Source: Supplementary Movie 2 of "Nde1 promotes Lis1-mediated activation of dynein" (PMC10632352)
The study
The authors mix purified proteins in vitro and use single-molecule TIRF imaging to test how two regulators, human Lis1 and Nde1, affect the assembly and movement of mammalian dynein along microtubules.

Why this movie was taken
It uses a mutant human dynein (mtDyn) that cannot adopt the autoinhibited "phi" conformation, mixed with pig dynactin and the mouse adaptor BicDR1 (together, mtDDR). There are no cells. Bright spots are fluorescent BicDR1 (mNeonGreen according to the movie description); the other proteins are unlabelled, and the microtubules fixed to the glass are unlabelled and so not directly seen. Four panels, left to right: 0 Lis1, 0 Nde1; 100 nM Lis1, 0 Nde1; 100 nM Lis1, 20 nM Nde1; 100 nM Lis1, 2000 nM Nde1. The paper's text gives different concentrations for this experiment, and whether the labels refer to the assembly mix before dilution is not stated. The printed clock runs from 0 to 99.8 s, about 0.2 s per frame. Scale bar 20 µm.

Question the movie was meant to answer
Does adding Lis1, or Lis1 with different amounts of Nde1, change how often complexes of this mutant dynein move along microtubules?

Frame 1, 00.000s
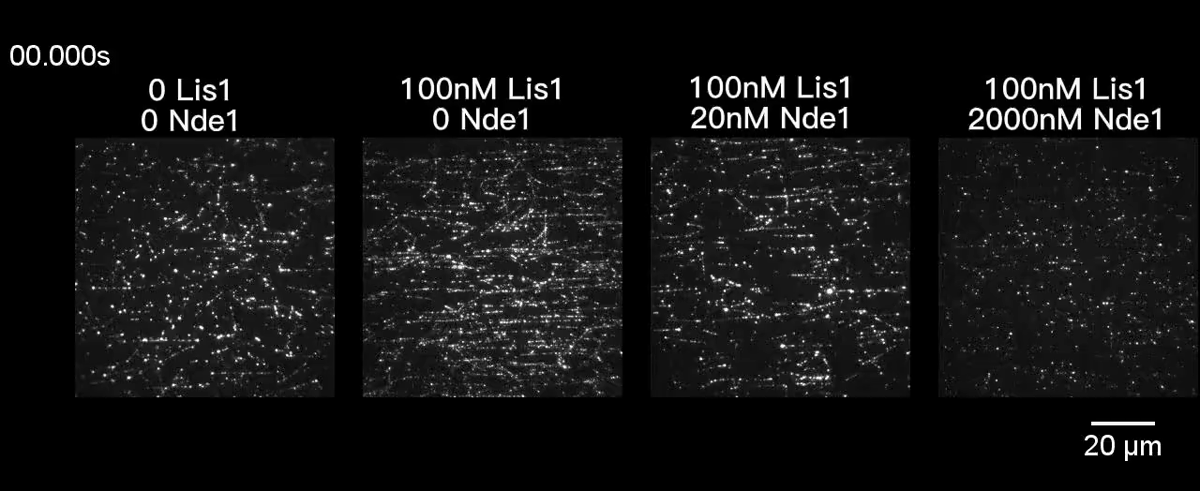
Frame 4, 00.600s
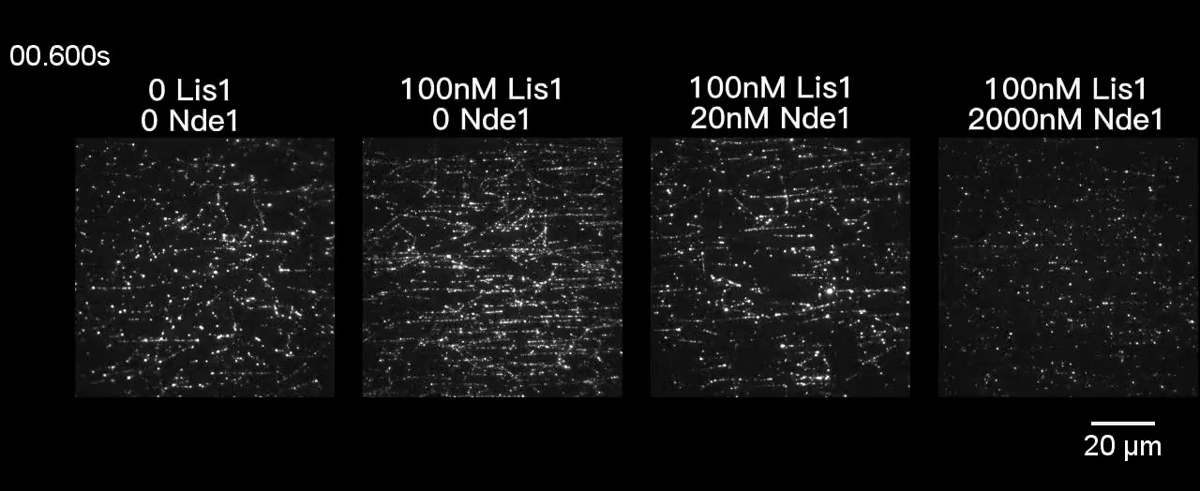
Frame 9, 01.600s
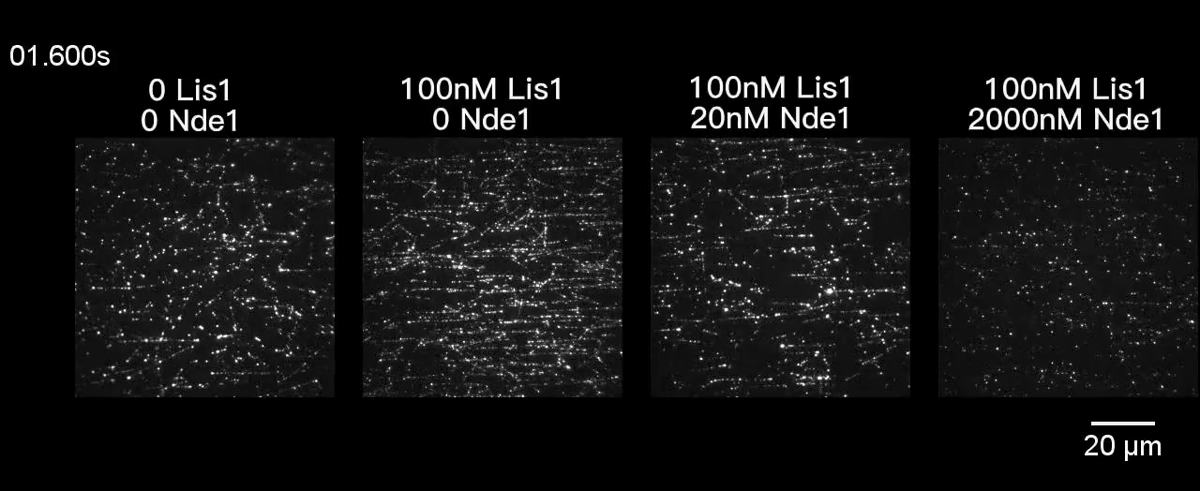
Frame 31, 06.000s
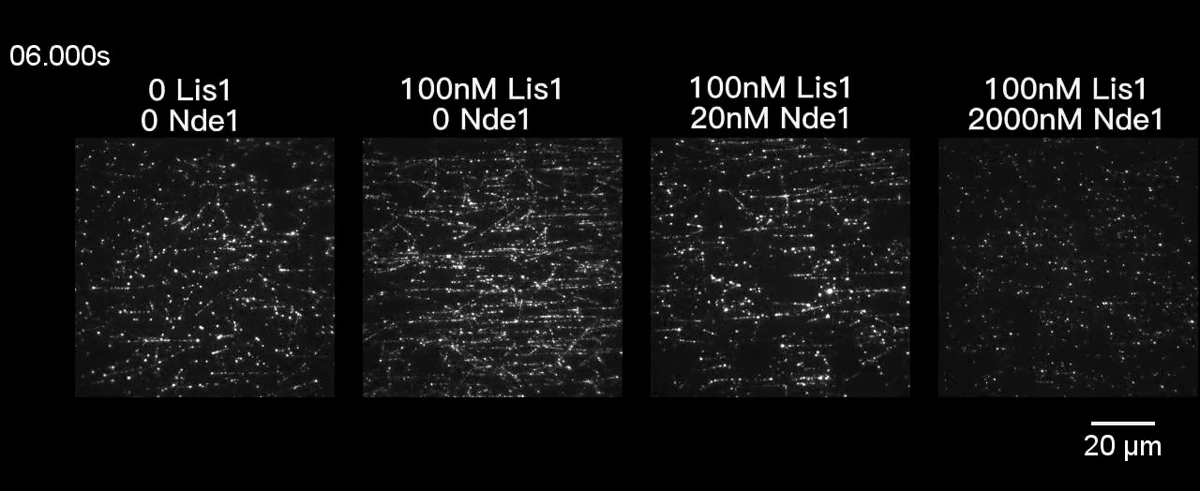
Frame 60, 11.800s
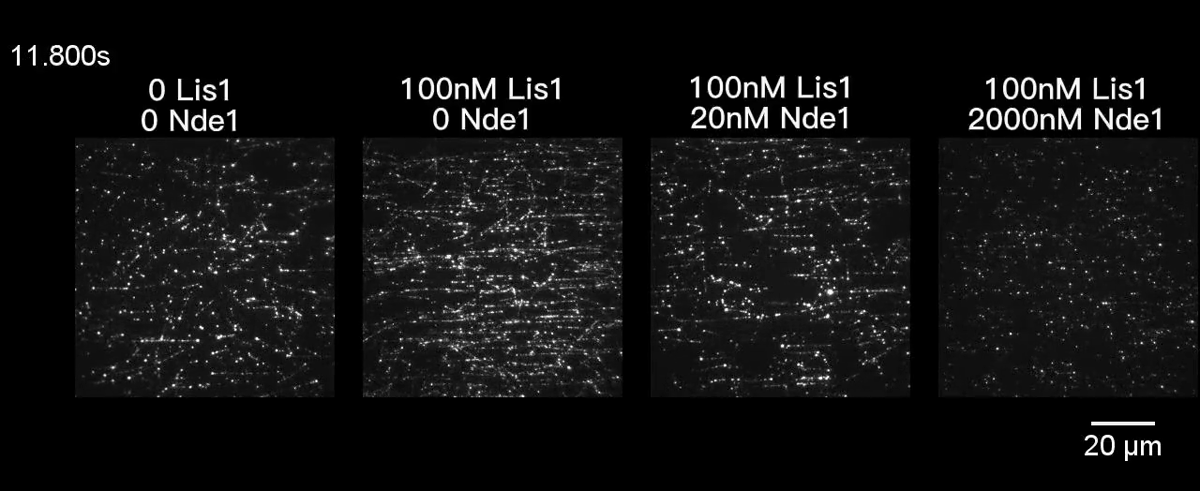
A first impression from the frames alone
With excess Nde1, mtDyn complexes are dimmer and fewer but walk faster. Frames show dim, thin rows with 2000 nM Nde1 throughout. The tracking recorded in the notes gives a median run speed near 0.3 µm/s against about 0.2 in the other fields, with about the same number of long runs per field as without regulators. A simple inhibitor that competes with p150 would lower run number but would not obviously raise speed. Inference: excess Nde1 may strip Lis1 from assembled motors, lower the number of BicDR1 complexes travelling together, or simply reduce crowding. The no-regulator field has no Lis1 yet is also slow, which weakens Lis1 removal as the only cause and favours oligomer size, crowding or a selective survival of the best-assembled complexes.

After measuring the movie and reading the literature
Excess Nde1 field: fewer, dimmer, faster dynein runs
In the one recording with a large excess of Nde1, the 387 moving dynein complexes tracked were dimmer and typically 1.3 to 1.4 times faster than those in the three other recordings, but with one recording per condition, Nde1 cannot be named as the cause.

The cause is untested: there is one recording per condition, and the experiments that would separate the explanations are not in this paper's movies.

Dynein needs dynactin and an adaptor to walk far. Nde1 binds the dynein intermediate chain that dynactin also uses, so an excess should hinder assembly. The first reader saw that the mutant complexes remaining in excess Nde1 looked dimmer but walked faster.

Tracking supports this for the one field. With 2000 nM Nde1, 387 runs have a median of 0.60 µm/s, against 0.42, 0.42 and 0.45 in fields with 485, 1178 and 538 runs; 32% exceed 0.8 µm/s against 9-15%. Several measurements shrink it. Peak speed differs about 1.2-fold and time-weighted speed hardly at all. Artificial runs show that the crowded Lis1 field reads low and loses over half of its fast runs, so the true ratio is nearer 1.3-1.4, and the Lis1 field probably contains more fast runs in absolute number. Spots are modestly dimmer, with unknown display scaling. Run counts are not frequencies, because microtubules are unseen.

Crowding is weakened as an explanation: isolated runs differ, 0.61 against 0.36-0.50. It is not excluded, because in moderately bright surroundings the excess-Nde1 field matches two of the others. Brightness explains little: dim isolated runs still differ, though the brightest hardly do. Lis1 removal is weakened because the field without Lis1 is equally slow.

Two accounts remain about equally likely. One is a difference between recordings: speeds drift upward within the movie by a similar amount, and the fast field looks like the others with a stretched clock, so temperature or frame interval could do it. The three other fields agree closely, which speaks against this. The other is selective survival: slow runs are 29% of the total against 44-48%, and the paper shows that excess Nde1 blocks assembly but spares formed wild-type complexes. That the survivors carry two dyneins is inference.

In the wild-type movie all four comparisons point the same way and two reach p<0.05, with only 37 and 16 runs. The paper plots wild-type velocity: with Lis1, excess Nde1 gives speeds at or above those without Nde1, but about equal to low Nde1 at two of three Lis1 doses. For the mutant I found only run frequency, down to about a third, and its kymographs show no obvious gain. For the paralogue Ndel1, others found slower or unchanged speed.

What is left as new is small: the same direction in a mutant that cannot form phi, in one field. Replicates at fixed temperature and frame interval would decide.

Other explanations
Difference between recordings (temperature, chamber age, true frame interval), about 38%, not excluded. For: one field per condition; median speed rises within the movie, A 0.41 to 0.54 and D 0.53 to 0.66, comparable with the effect; after median rescaling D is not distinguishable from A, B or C (KS p 0.19, 0.07, 0.20); D runs are shorter in time (6.0 against 7.6-8.2 s) at similar length, as a wrong clock would give. Against: A, B and C agree within 0.03 µm/s; the direction repeats in Movie 1.

Crowding, about 12%: weakened, not excluded. Against: runs with 0-1 mobile neighbours, D 0.61 (208 runs) against 0.41, 0.36, 0.50, and local mean 24-28, D 0.62 against 0.40, 0.36, 0.40; speed in B does not fall with density (rho +0.12). For: the gap closes at local mean 28-34 against A and C, and in D speed falls with static density (rho -0.14, p=0.008). Stalled or unlabelled dynein and Nde1 cannot be seen.

Fewer BicDR1 per spot or aggregates, about 8%. For: dimmer runs are slightly faster in all 4 fields (rho -0.06 to -0.19); brightest runs hardly differ. Against: D is highest in 5 of 5 amplitude bins, and dim isolated runs give 0.54 (189 runs, 0.49-0.60) against 0.41 (90), 0.30 (66), 0.39 (95), uncorrected units.

Lis1 stripped from motors, about 7%. For: the paper says Nde1 and dynein share a Lis1 site and cites faster motion after Lis1 leaves. Against: the no-Lis1 field is equally slow; Movie 1 shows the same direction without Lis1.

Tracking bias alone, about 2%: it explains part of the gap to B, not to A or C.

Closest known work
Nearest: PMC10632352 (source, opened). Same proteins; Supplementary Fig. 1b gives wild-type velocity with Lis1 and excess Nde1 at or above that without Nde1. Left as new: the same direction in phi-blocked mutant dynein, from one field, and the test against density and brightness.
PMC10248797 (opened, passages): the paralogue Ndel1 lowers landing rate and about halves DDB velocity, with little velocity effect using NINL; Lis1 attenuates its negative effect. Same loss of runs, opposite or no speed change; other adaptors, 300 nM Ndel1. This speaks against a general speed gain.
PMC10511499 (opened, passages): abstract says Ndel1 competes with p150 for the intermediate chain; no matching speed result in the passages read.
PMC5413349 (abstract only): LIS1 raises frequency and velocity of dynein-dynactin-adaptor runs.
Two searches for the earlier Lis1-dynactin pairing papers did not return them.

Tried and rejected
Exactly repeated frames: none. Drift: about 1 px or less over the movie; saturation under 0.3% of pixels. Contrast x0.8, 3-px linking and looser run rules: D stays at 0.56-0.62 against 0.40-0.45; in 5 of 5 matched time blocks D is fastest. Earlier claims withdrawn: that tracking shows no speed bias in any field (B reads low); that crowding is rejected (only weakened); that fast runs are most numerous in D (true of raw counts, probably not against B after correction). Bleaching-step counting was not attempted on compressed video with unknown scaling.

